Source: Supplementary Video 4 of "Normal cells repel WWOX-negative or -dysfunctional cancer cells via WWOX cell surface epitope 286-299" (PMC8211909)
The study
The authors compare cultured cells that have functional WWOX with cells that lack it or carry a dysfunctional form. They film how the two kinds of cell behave when they meet, and how each responds to stress such as UV irradiation.

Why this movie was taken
It shows the stress response of one cell line with functional WWOX, L929S, a TNF-sensitive mouse fibroblast line. The cells were exposed to UV (960 mJ/cm2 in the video legend; the main text gives 480), then chilled at 4 °C for 5 min, then filmed at room temperature. It is a single panel of adherent cells that looks like phase contrast. In this type of assay the authors add Fluo-8 (green, calcium), DAPI (blue, DNA) and propidium iodide (red, taken up by dying cells), but the legend does not say which dyes, if any, are shown here. Stated interval: 5 min per picture; the printed clock runs from about 0 to 3 h 40 min. Scale bar 50 µm.

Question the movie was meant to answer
How do the shape and internal appearance of L929S cells change, if at all, after UV and cold shock, and when?

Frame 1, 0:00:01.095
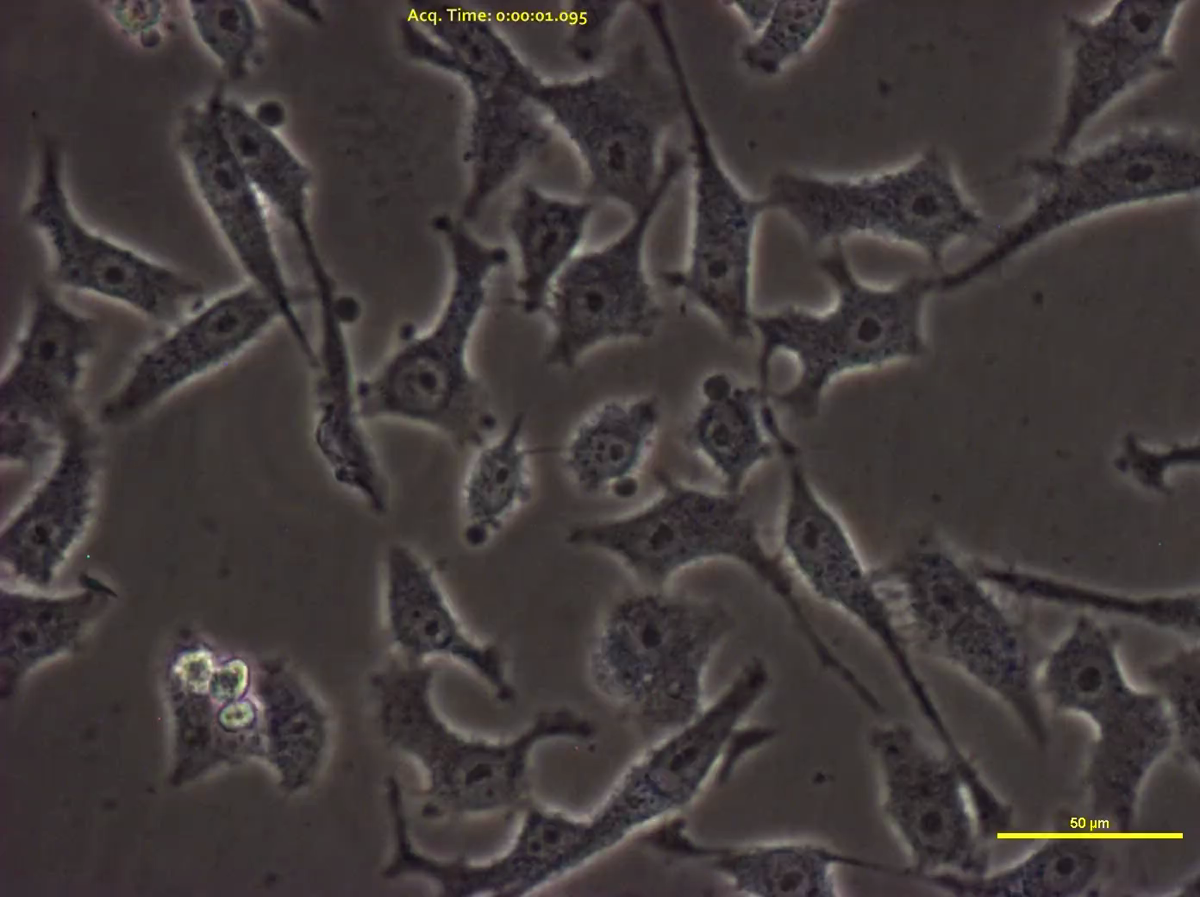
L929S cells are mouse fibroblasts that cling to the dish through adhesions at their margins, and actin and microtubules stretch them between those anchor points. Their shape therefore reports on the cytoskeleton, while membrane and ion pumps hold their volume steady. UV damages DNA and membranes, and in other work it activates WWOX, which moves to the nucleus and takes part in stress and death signalling. Chilling slows pumps and destabilises microtubules, and filming at room temperature keeps enzymes, including those of apoptosis, slower than at 37 °C. The experiment asks whether these WWOX-functional cells recover, undergo apoptosis with shrinkage and blebbing, or swell and die another way.

Most cells are still spread into spindle or star shapes with long processes, and their nuclei show smooth outlines and dense nucleoli, so cell architecture has largely survived the treatment. A few smaller cells have drawn in, with ruffled margins, and several cells carry smooth, dark round protrusions, probably membrane blebs. Because filming began after the treatment, these could be early injury or could predate it. The highly refractile bodies clustered on one group are probably dead cells or their remnants. No dye signal is evident, so calcium and membrane integrity cannot be judged.

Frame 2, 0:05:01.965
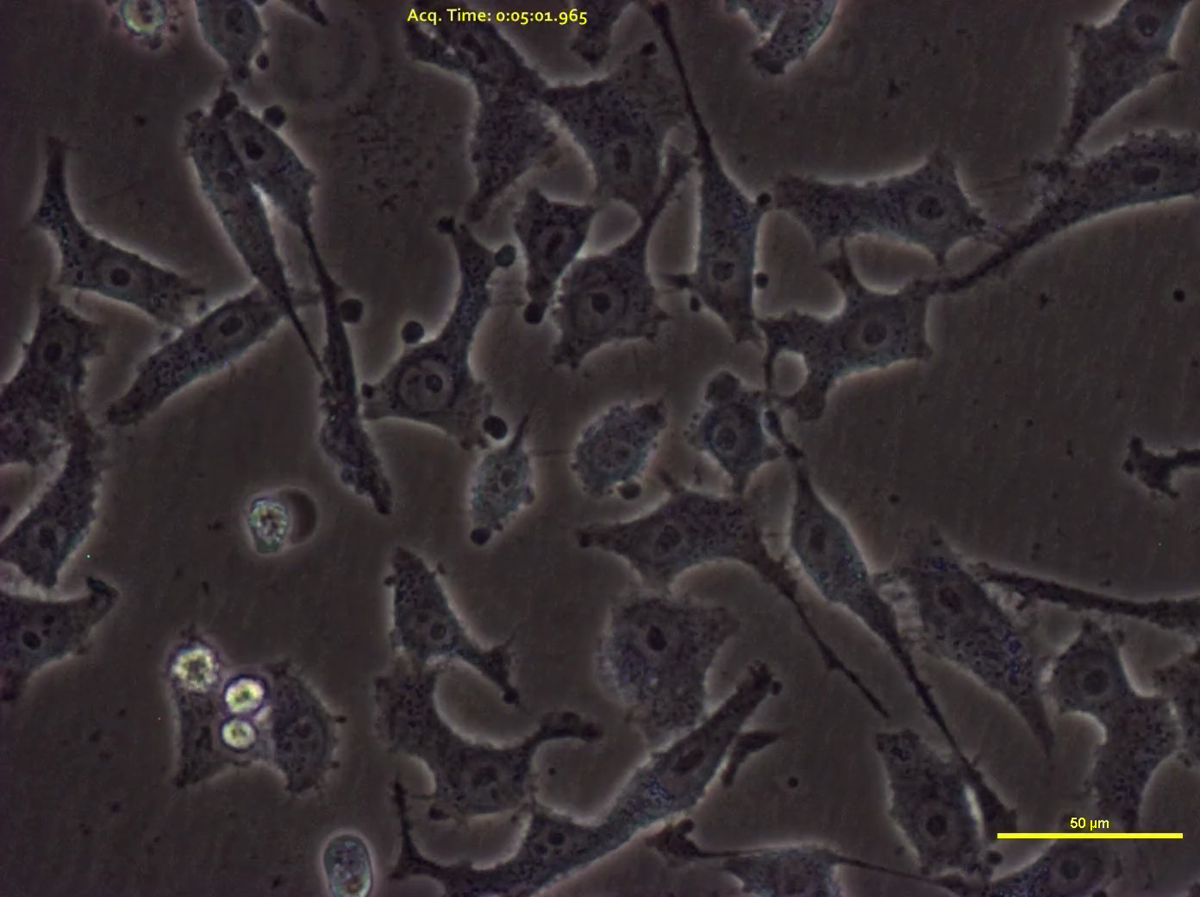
The spread fibroblasts are now losing local control of their surface while their bodies stay anchored. Over five minutes the star-shaped cell left of centre enlarges the smooth dark bleb on its flank and another at its lower edge, and similar spheres appear on neighbours, including at the lower tip of a small cell above centre. Probably the membrane is peeling from a weakened actin cortex and internal pressure is pushing cytosol into the pocket. UV or chilling could each contribute, as could rewarming. Because several of these blebs are new or growing, at least part of the blebbing is ongoing rather than pre-existing.

Many margins look finely ragged, but the opening picture was blurrier, so edge retraction cannot be inferred from that. Processes hold and nuclei keep smooth outlines and nucleoli, with no evident condensation. Two rounded cells, one with a large pale-rimmed bleb, now lie where no cell was attached, so they probably drifted in. The refractile bodies have shifted position, which fits loosely attached dead cells.

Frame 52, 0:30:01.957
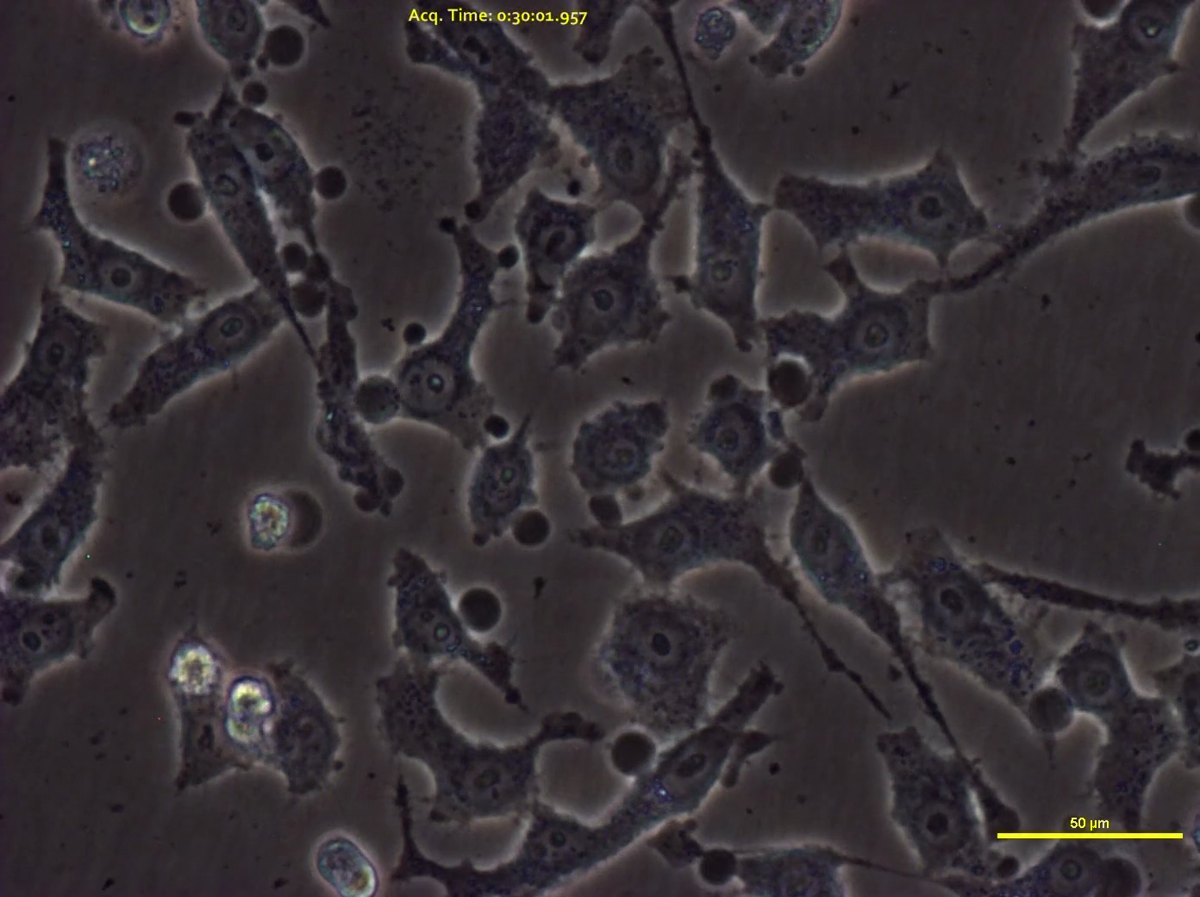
The fibroblasts have moved from small, partly reversible blebbing to slow inflation of large blebs. Some early blebs were withdrawn, including one on the thin process of the paired spindle cells and two on the elongated cell right of centre, so actomyosin could probably still rebuild a cortex there. From about 15-20 minutes, new blebs form and keep growing. The star-shaped cell inflates one on its left flank while its older blebs stall, and by 30 minutes many cells carry one or more, some about 12 µm wide. Most look smooth and uniform, suggesting cytosol largely free of organelles, although the star-shaped cell's contains specks.

Growth over minutes without withdrawal suggests failed cortical repair, perhaps with salt and water entry as ion pumps falter. In other work, UV plus cold gives "bubbling" death with a single bubble arising from each nucleus (PMC4480731); here the blebs emerge at cell margins, several on some cells, and a nuclear origin cannot be judged.

Bodies remain anchored. Nuclear outlines and nucleoli look sharper, with bright spots in some, but focus may contribute and chromatin is not clearly condensed.

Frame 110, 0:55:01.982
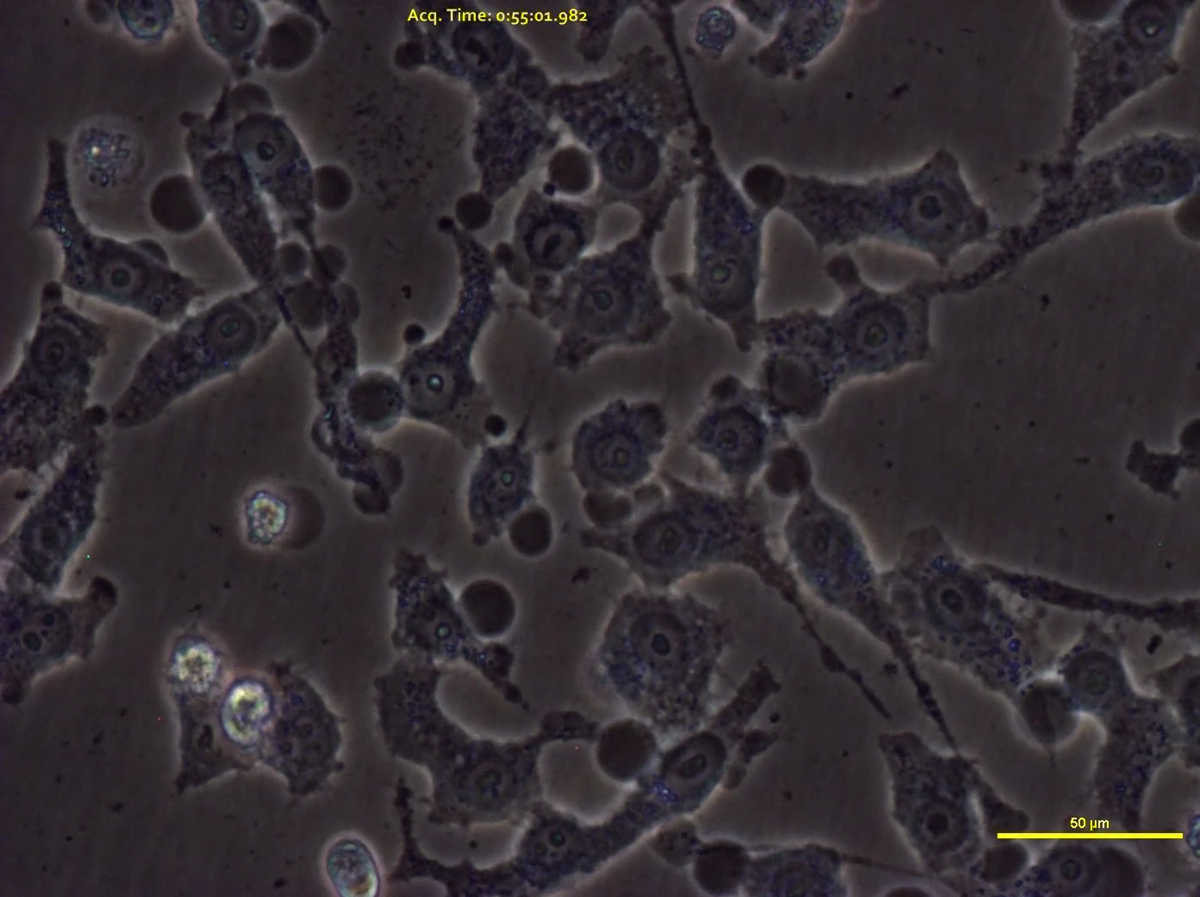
The fibroblasts are now swelling steadily into their blebs, and none of the large ones is withdrawn. The bleb beside the paired spindle cells widens from about 10 to 15 µm, roughly a three- to fourfold volume gain if spherical. New ones, such as that on the pointed end of the polygonal cell in the upper right, reach about 11 µm within the interval.

Several blebs turn paler as they widen. A thicker pocket of unchanged cytosol should look darker, so their contents are probably being diluted by water following salt through failing pumps or leaky channels. The star-shaped cell's two small blebs barely change while its large one grows; perhaps narrow necks or a rebuilt cortex isolate them.

Cell bodies stay anchored. Nuclei keep their round outlines but turn somewhat darker against the medium, which could be the start of chromatin condensation. The surface change resembles swelling injury more than classical apoptosis, although membrane rupture is not evident.

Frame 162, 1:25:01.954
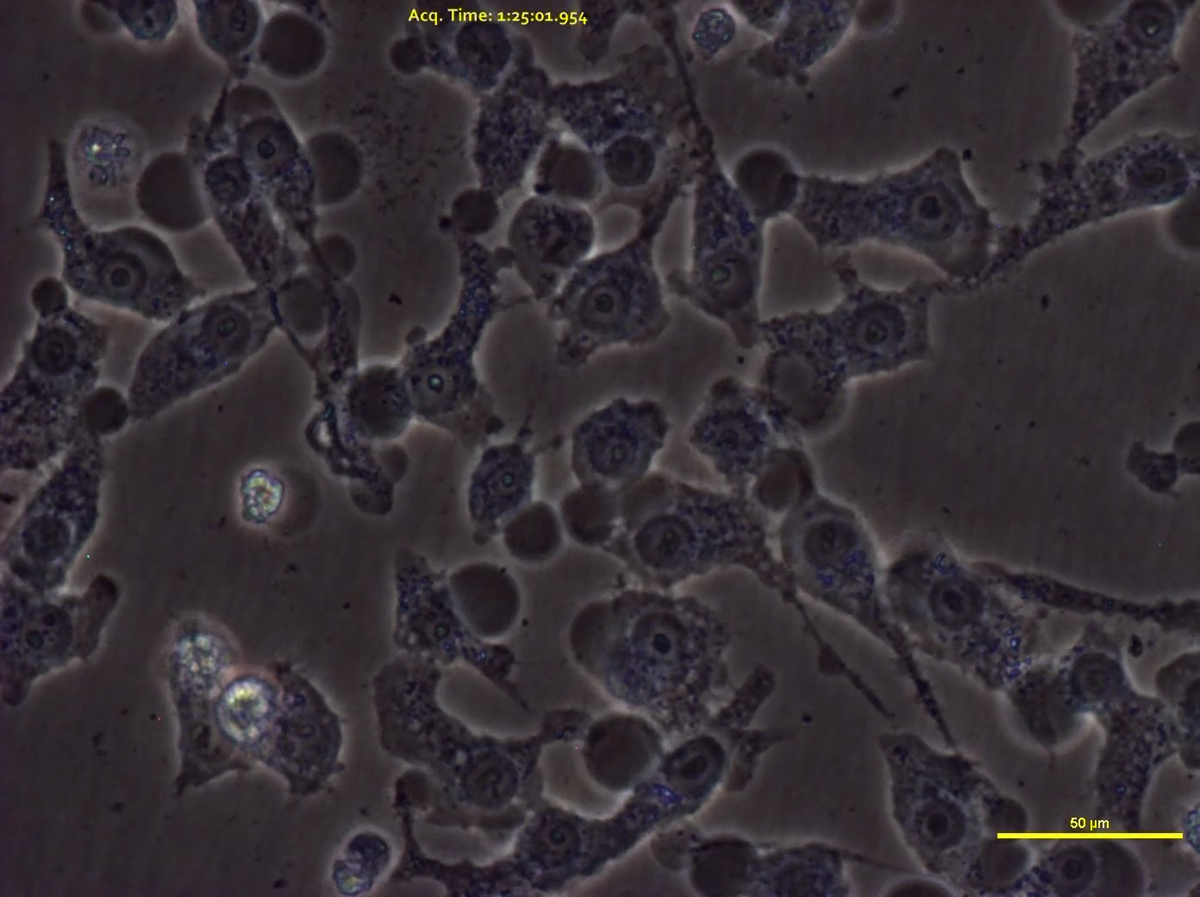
The fibroblasts keep gaining volume through their blebs while their nuclei begin to shrink. The bleb left of the paired spindle cells widens from about 15 to 20 µm, and the one on the pointed end of the upper-right polygonal cell from about 11 to 18 µm. Many blebs also pale further, supporting continued water entry and dilution. The large round cell below centre joins late, raising a broad pale bulge along its left flank from about 1:10 while its nucleus stays in place, which argues against a nuclear origin for that bleb.

The star-shaped cell's small flank bleb pales and flattens from about 1:15 and its lower one fades by 1:25, while its large one persists. Either local cortex still contracts, or fluid redistributes toward the larger, softer bleb.

The refractile round cell at the lower edge loses its bright halo between 1:05 and 1:10, probably through swelling or membrane leakage, although rotation is possible. In attached cells, most nuclei become smaller, rounder and darker, a typical width falling from about 16 to 14 µm, so chromatin is probably condensing. A small upper-central cell loses its clear nuclear border abruptly at about 1:15. No nucleus fragments.

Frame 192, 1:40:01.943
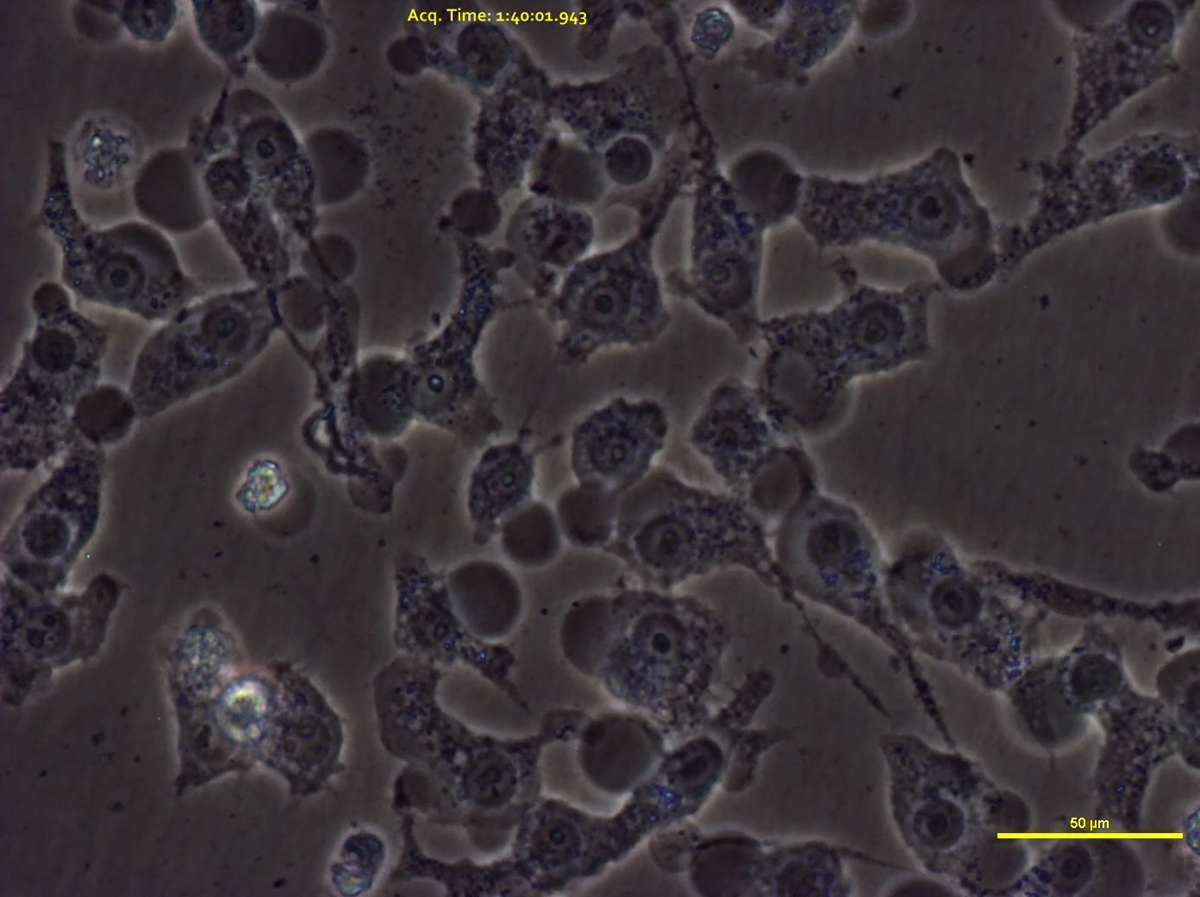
The fibroblasts are still taking on volume, but the large blebs no longer behave alike. The one left of the paired spindle cells has almost stopped widening, and its partner on the right side gains only about 1 µm in 15 minutes after about 7 µm over the previous 30. The star-shaped cell's large bleb still adds nearly 3 µm, and the one on the pointed end of the upper-right polygonal cell about as much. Slowing in some could reflect weakening osmotic drive or rising membrane tension; the others probably have softer cortex or more inflow.

Swelling continues elsewhere. The dark bleb between cells near the left edge expands from about 13 to 16 µm, the large round cell's flank bulge extends further, and the polygonal cell enlarges a second, rounded lobe at its opposite, lower corner. That cell has therefore probably lost cortical support at more than one site.

Nuclei keep condensing across the field. The one in the upper centre is now a small dark disc with a bright rim, about 12 µm wide against 16 µm at 0:55, and others near the left edge and lower right are shrinking too. No attached cell visibly ruptures.

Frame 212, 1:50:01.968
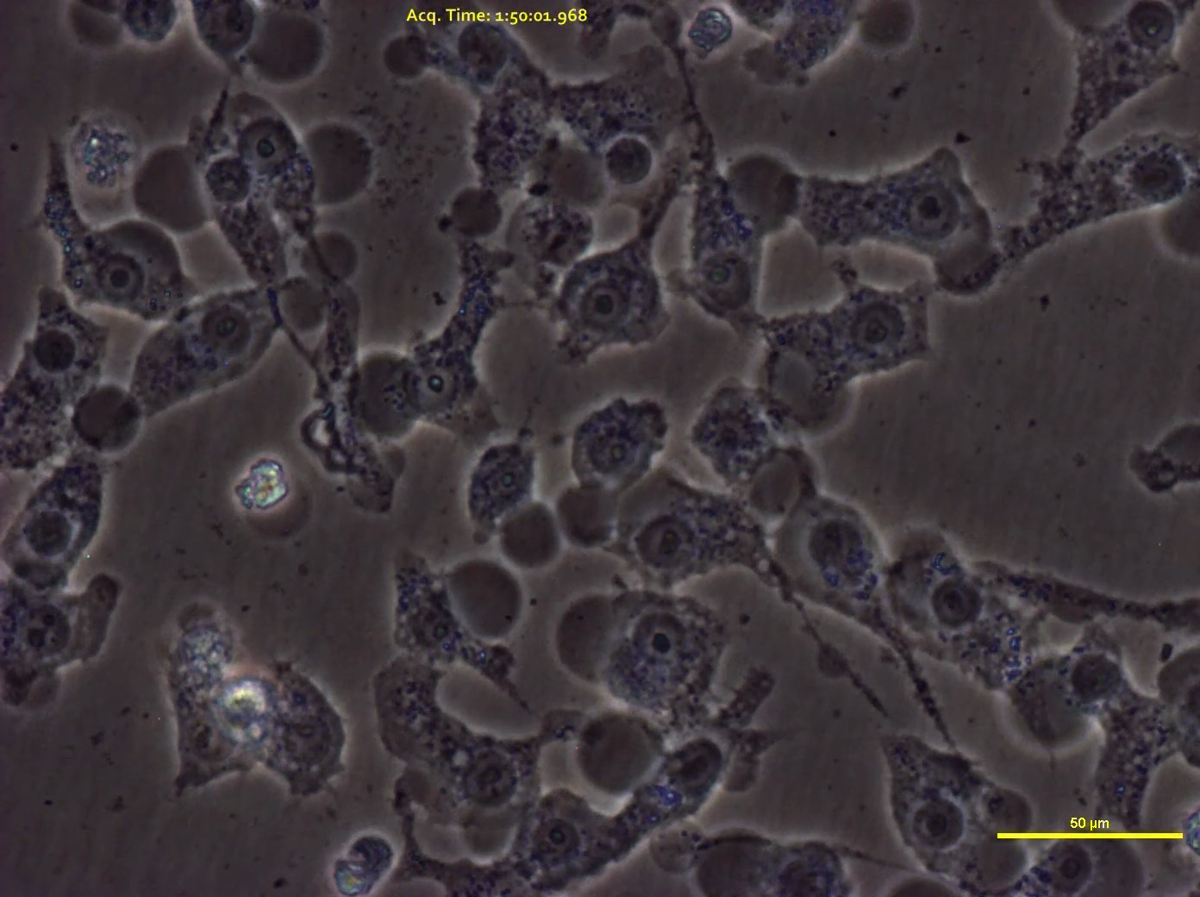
The fibroblasts are still gaining fluid, but their surfaces behave unevenly: large blebs persist or creep outward while some small ones collapse. The dark bleb between cells near the left edge widens from about 16 to 18 µm, and a neighbour below raises a rounded bulge from its formerly ragged lower tip. Meanwhile the adjacent cell loses the dark bleb from its upper end, leaving a granular, tapered margin, and the small bleb on the left side of the bottom-centre group also subsides. Local cortex may still be contracting these small pockets, or their fluid may be draining back into the cell body.

The granular, refractile cell on the lower-left group enlarges a small dome over the ten minutes. If that dome is its own, its membrane still holds pressure, so my early grouping of it with dead remnants may be wrong.

The bleb left of the paired spindle cells is nearly static. Nuclei continue to shrink slightly and darken, while their outlines stay whole and none fragments, so condensation is proceeding without visible nuclear break-up.

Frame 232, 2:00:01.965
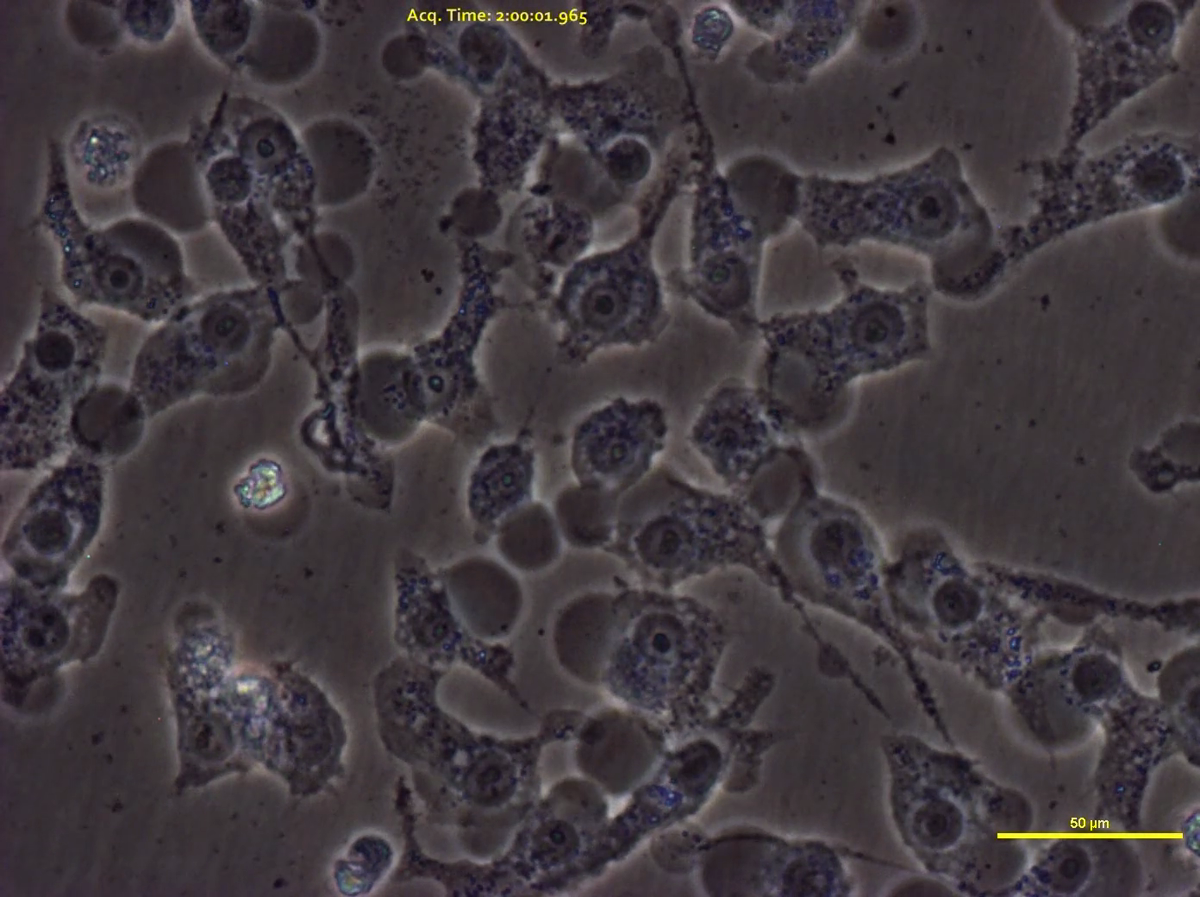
The fibroblasts are still failing at fresh sites while their established blebs grow unequally. A cell in the bottom-centre group raises a smooth dome above its nucleus by 1:55, and by 2:00 it is about 15 µm wide. The elongated cell beside the paired spindle cells also bulges along its formerly straight lower margin. Cortical support is therefore probably still giving way cell by cell. The bleb left of the spindle pair and that on the pointed end of the upper-right polygonal cell have nearly stopped widening, perhaps because osmotic inflow balances membrane tension, but the bleb near the left edge and the star-shaped cell's large one each gain about 2 µm in ten minutes.

The brightest rounded body on the lower-left group dims abruptly between 1:55 and 2:00, leaving granular material and making the nucleus of the attached cell beside it easier to see. Loss of dry mass through a leaking membrane would explain this, although rotation or flattening is possible. If it leaked now, it had still been holding its contents, so my early label of dead remnant may have been premature.

Many attached cells now have compact, dark nuclei about 13 µm wide, in which nucleoli are harder to pick out. None visibly ruptures or fragments.

